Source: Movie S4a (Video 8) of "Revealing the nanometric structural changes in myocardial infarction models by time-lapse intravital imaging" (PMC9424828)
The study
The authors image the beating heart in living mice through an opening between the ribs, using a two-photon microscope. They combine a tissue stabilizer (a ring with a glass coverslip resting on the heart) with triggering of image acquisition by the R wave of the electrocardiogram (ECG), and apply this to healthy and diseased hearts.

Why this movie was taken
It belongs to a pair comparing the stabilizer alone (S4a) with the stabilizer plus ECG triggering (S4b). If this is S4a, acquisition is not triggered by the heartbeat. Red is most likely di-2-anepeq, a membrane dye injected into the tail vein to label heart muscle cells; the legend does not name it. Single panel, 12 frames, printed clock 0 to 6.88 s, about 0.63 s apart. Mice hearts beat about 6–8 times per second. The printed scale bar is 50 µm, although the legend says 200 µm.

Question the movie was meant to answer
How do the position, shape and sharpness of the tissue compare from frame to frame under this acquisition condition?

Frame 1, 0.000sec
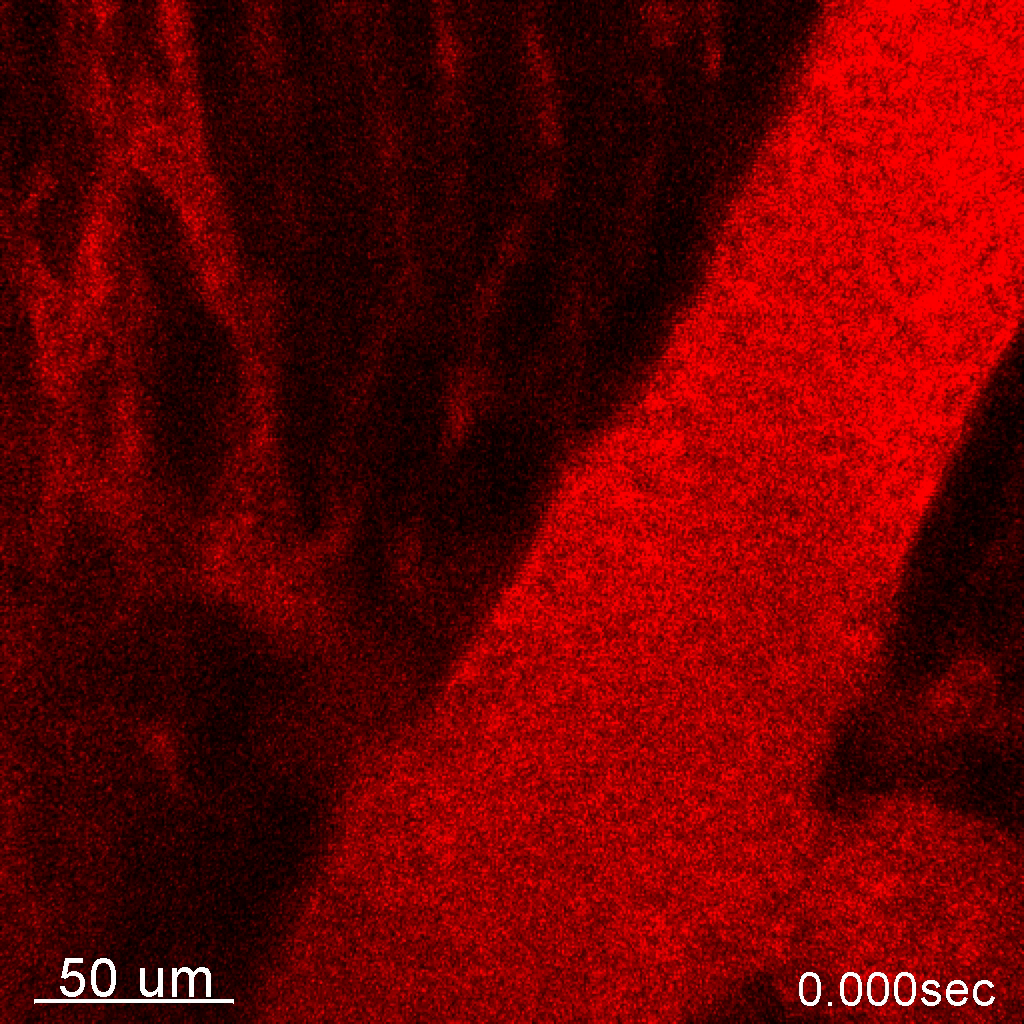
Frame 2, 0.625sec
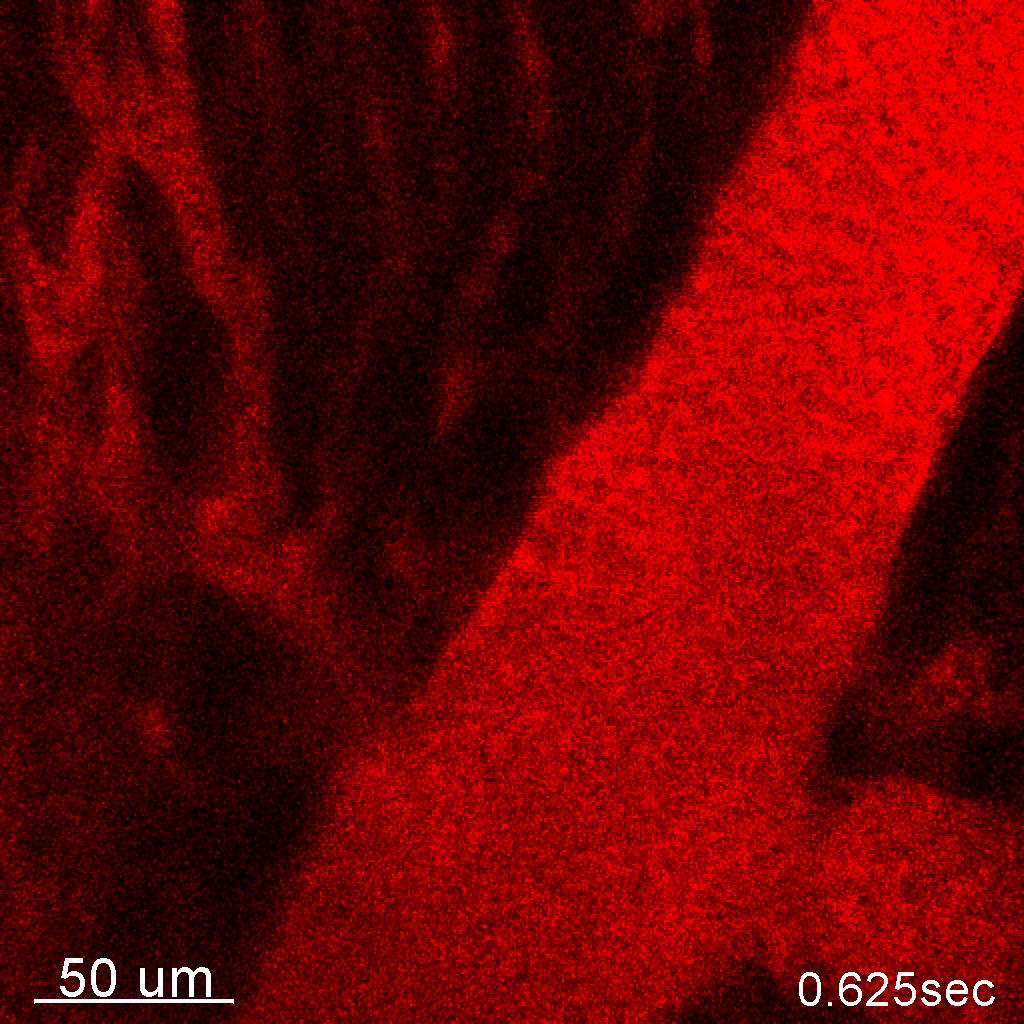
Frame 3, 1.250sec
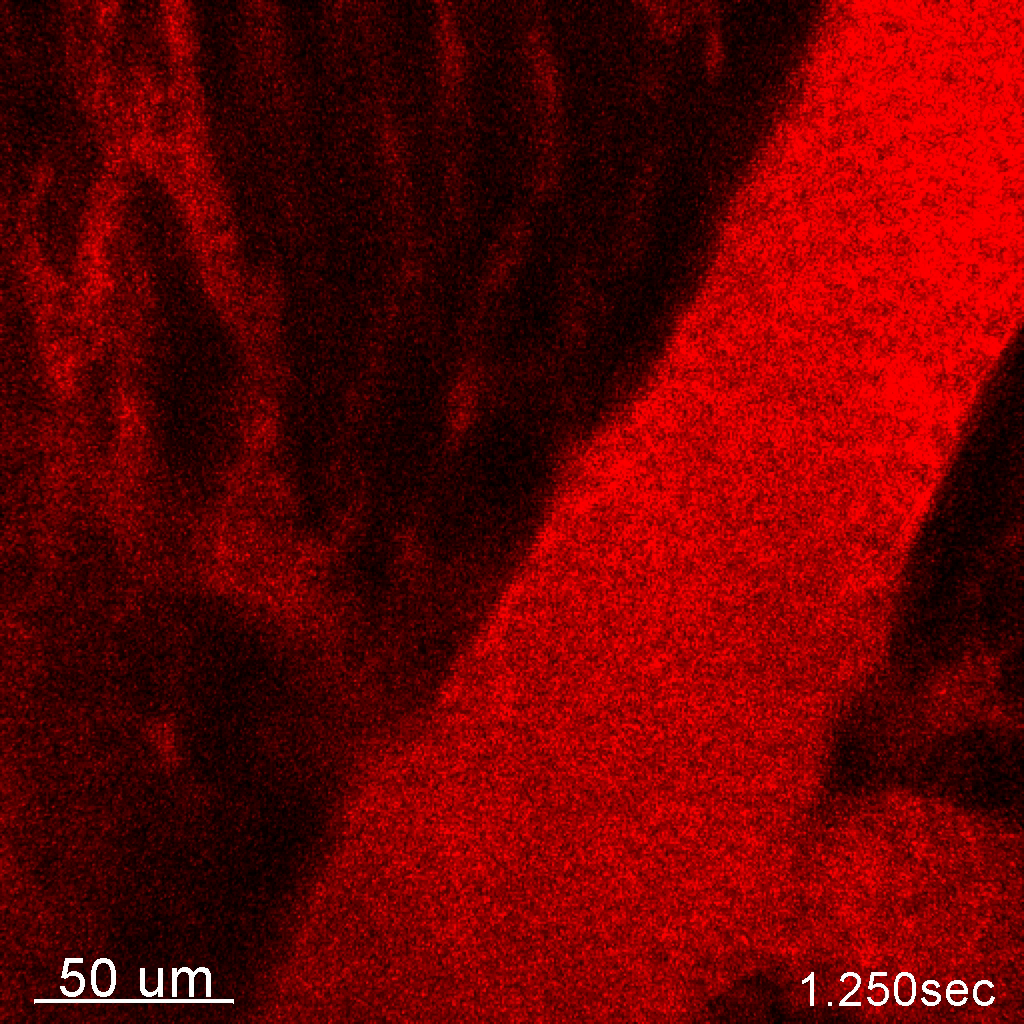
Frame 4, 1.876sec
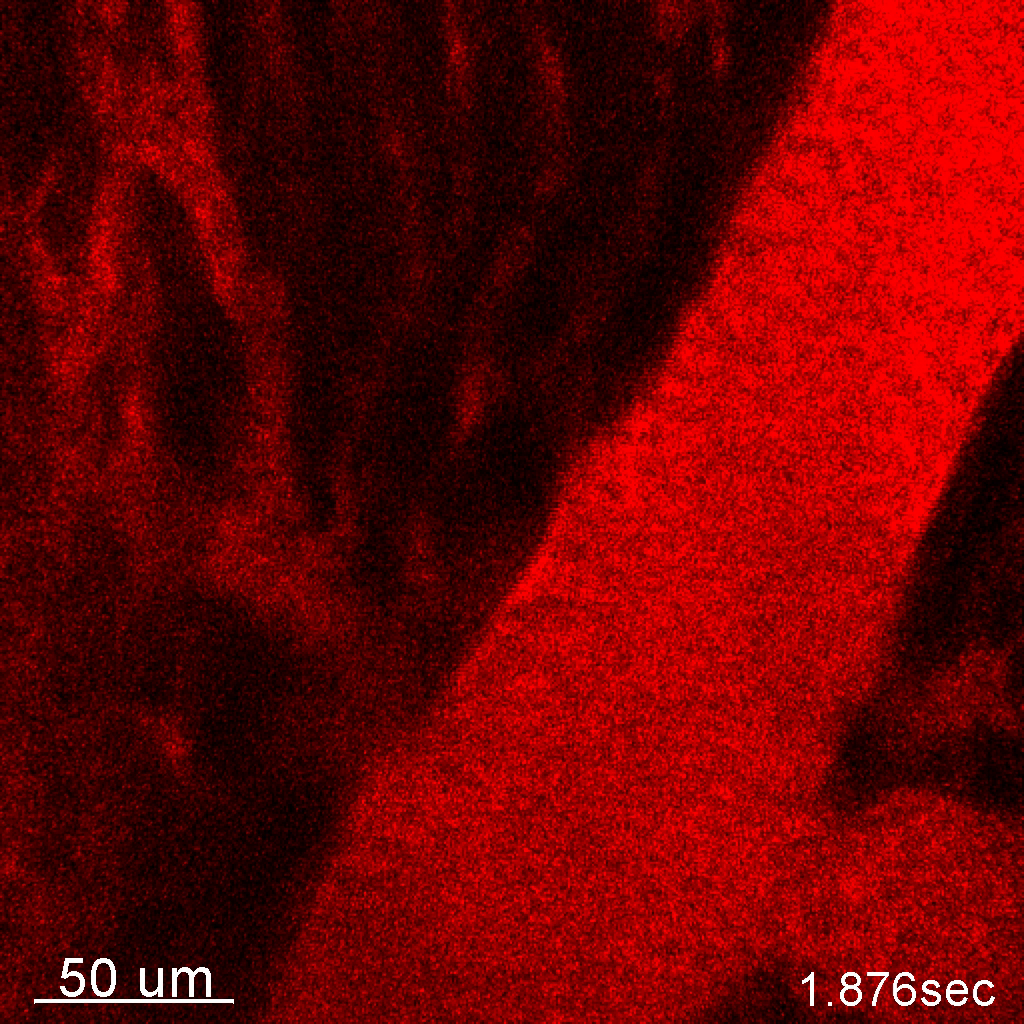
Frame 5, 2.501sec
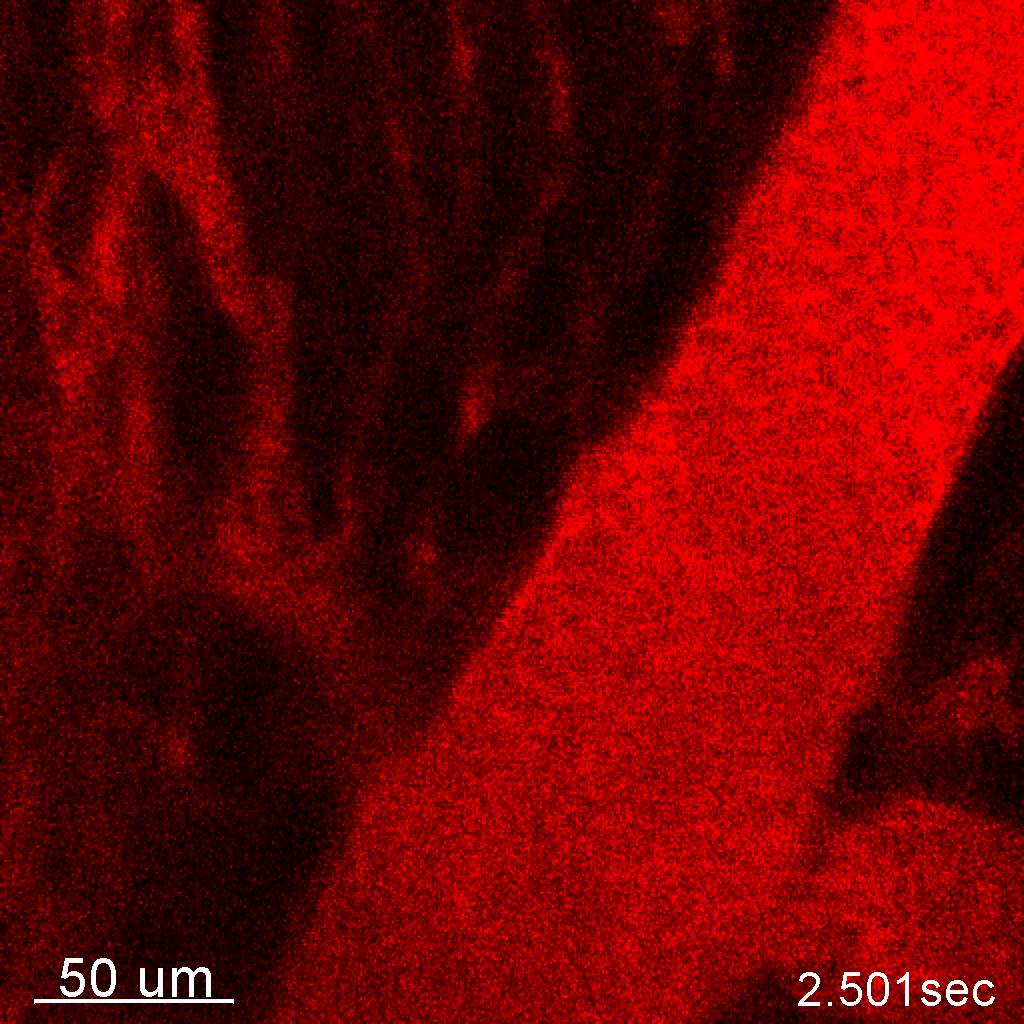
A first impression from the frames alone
The evenly spaced clock conflicts with the suggestion that this is the ECG-triggered movie. The printed times advance by 0.625-0.626 s at every step. If each frame waited for an R wave, real timestamps would normally vary with the beat interval, so this regularity favours free-running acquisition and weakens the suggestion in the summary that the file labels are swapped. The low shear within frames still points toward triggering or strong restraint. The clock could have been printed from a nominal interval, so the two lines of evidence remain unreconciled. If acquisition is free-running, the ring alone gives unusually stable frames at this site.

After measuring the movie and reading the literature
Movie's even clock cannot reveal heartbeat triggering
The perfectly even time stamps on this beating-heart movie do not by themselves show that it was recorded without heartbeat triggering, because the one triggered partner movie carries an equally even clock that advances while its picture is repeated.

The decisive test, the original timestamps and trigger log, cannot be run here, so whether this movie was triggered stays open. What can be tested is whether its even clock answers the question. It does not.

A heart does not beat like a metronome, so frames released by the R wave should be unevenly spaced. The first reader's observation is correct: all twelve printed times fit one interval of 0.6255 s. The premise is fair too: two of two triggered S3 movies opened print uneven steps of 163-187 and 155-180 ms.

The inference fails on the partner movie. Video9 shows the field of Supplementary Figure S4b, labelled stabilizer plus ECG, and all thirteen of its times are equally even. Yet two of its twelve steps repeat the same picture. The figure gives the true-looking times: 0, 161, 310 and 470 ms. If software shows the latest available image on an even 154.75 ms grid, frames 1-5 should show panels 1, 1, 2, 3, 4, which is what the movie shows; panels were matched by eye. Video3 also has a clock that advances at all 332 repeated images, although its average pace is right. So one of one figure-verified triggered movie carries an even clock that is not its acquisition record.

One result goes the other way. Under the same rendering, Video8 would show no repeats in only about 9% of cases if it held one unevenly timed image per movie frame. It shows none. That favours regular acquisition, but a longer series thinned to twelve frames, triggered or not, never repeats in simulation. The absence therefore tilts towards untriggered recording without settling it.

The label-swap idea is rejected by the figure match, not by the clock. Video8 is not the field printed as Figure S4a, where the tissue is lost within 100 ms.

Nor is stability decisive. All eleven later frames match the first at 0.84-0.87, with drift up to about 12 µm. Ring-only Video2 at a similar spacing keeps a median of 0.82, while triggered Video4 and Video7 score 0.34 and 0.68. The fields and magnifications differ, so these are loose controls. Another mouse study with a glued window measured about 32 µm in-plane motion over the heartbeat, which makes Video8's steadiness at arbitrary phases somewhat surprising, if they are arbitrary.

Seen: the even clock here, and an even non-acquisition clock in the triggered partner. Inferred: Video8 was rendered the same way. Untested: its trigger status and the software setting. The finding is a caution about one pair of movies, not about cardiac biology.

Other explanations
A. Untriggered, either regular at 0.6255 s or 30 Hz thinned about 19-fold by rendering (about 50%; can be true while the clock stays uninformative). For: S4a file slot; no repeats (about 11:1 over triggered with one image per movie frame). Against: Figure S4a, ring only, is another field that loses the tissue within 100 ms, whereas Video8 stays in plane in 12 of 12 frames; PMC6079295 measured about 32 µm in-plane motion over the cycle with a glued window.
B. Triggered images, thinned about four-fold, or selected by hand (about 40%). For: 12 of 12 frames in plane; 0.6255 s = 4 x 156.4 ms, near Figure S4b's mean of 156.7 ms. Against: four beats fit almost any interval of 0.5-0.67 s at 6-8 Hz; file slot; triggered Video4, Video7 and Video9 are less steady than Video8.
C. Triggered, one image per movie frame, true even times (about 7%). Against: uneven steps in Video4 and Video7 (SD 6.2 and 7.3 ms).
D. Labels swapped, Video8 being the S4b sequence (about 3%). Against: Video9 matches Figure S4b.
E. 'Unusually stable' ring-only site: not established. Ring-only Video2 every 19th frame keeps correlation median 0.82, minimum 0.68, shifts up to about 7 µm. Its field is smaller and its motion slow, so the control is loose.

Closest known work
Nearest: PMC9424828 (source, opened in part): Figure S4b prints uneven times for the field whose movie has an even clock, without comment. What is left as new is only that mismatch and its rendering explanation, a data-handling note.
PMC6079295 (opened in passages): mouse heart with a glued, stabilized window, 30 frames/s untriggered, sorted afterwards by ECG and ventilator; about 32 µm in-plane and 3.9 µm axial motion over the cardiac cycle. Same: untriggered imaging with stabilizer. Differs: nothing on exported clocks.
PMC6207786 (opened in passages): clear 15 frames/s ungated movies of rat heart under a suction stabilizer. Differs: rat, suction.
PMC4428079 (opened in passages): review; native heart-rate variability is hard to track for triggering. Supports the premise that true trigger times vary.
PMC6803816, PMC11367956: search results only, not opened. A search on wrong microscopy time stamps found nothing relevant.

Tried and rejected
Strip-wise phase correlation: stuck at zero vertical shift; rejected. Row-band x shifts: noisy in lower rows. Edge wobble as a test for a slow scan spanning several beats: confounded by a vessel notch moving in y; inconclusive. Four-beat arithmetic: too permissive. Nearest-image rendering: rejected by Video9's repeat pattern. Stability as a sign of triggering: median correlation to first frame is 0.34 (Video4), 0.68 (Video7), 0.82 (Video9 without repeats), 0.85 (Video8), 0.82 (Video2, every 19th frame); magnifications differ, so it does not identify triggering. Repeat test: positive in Video9 and Video3, so its negatives in Video8 and Video2 count.

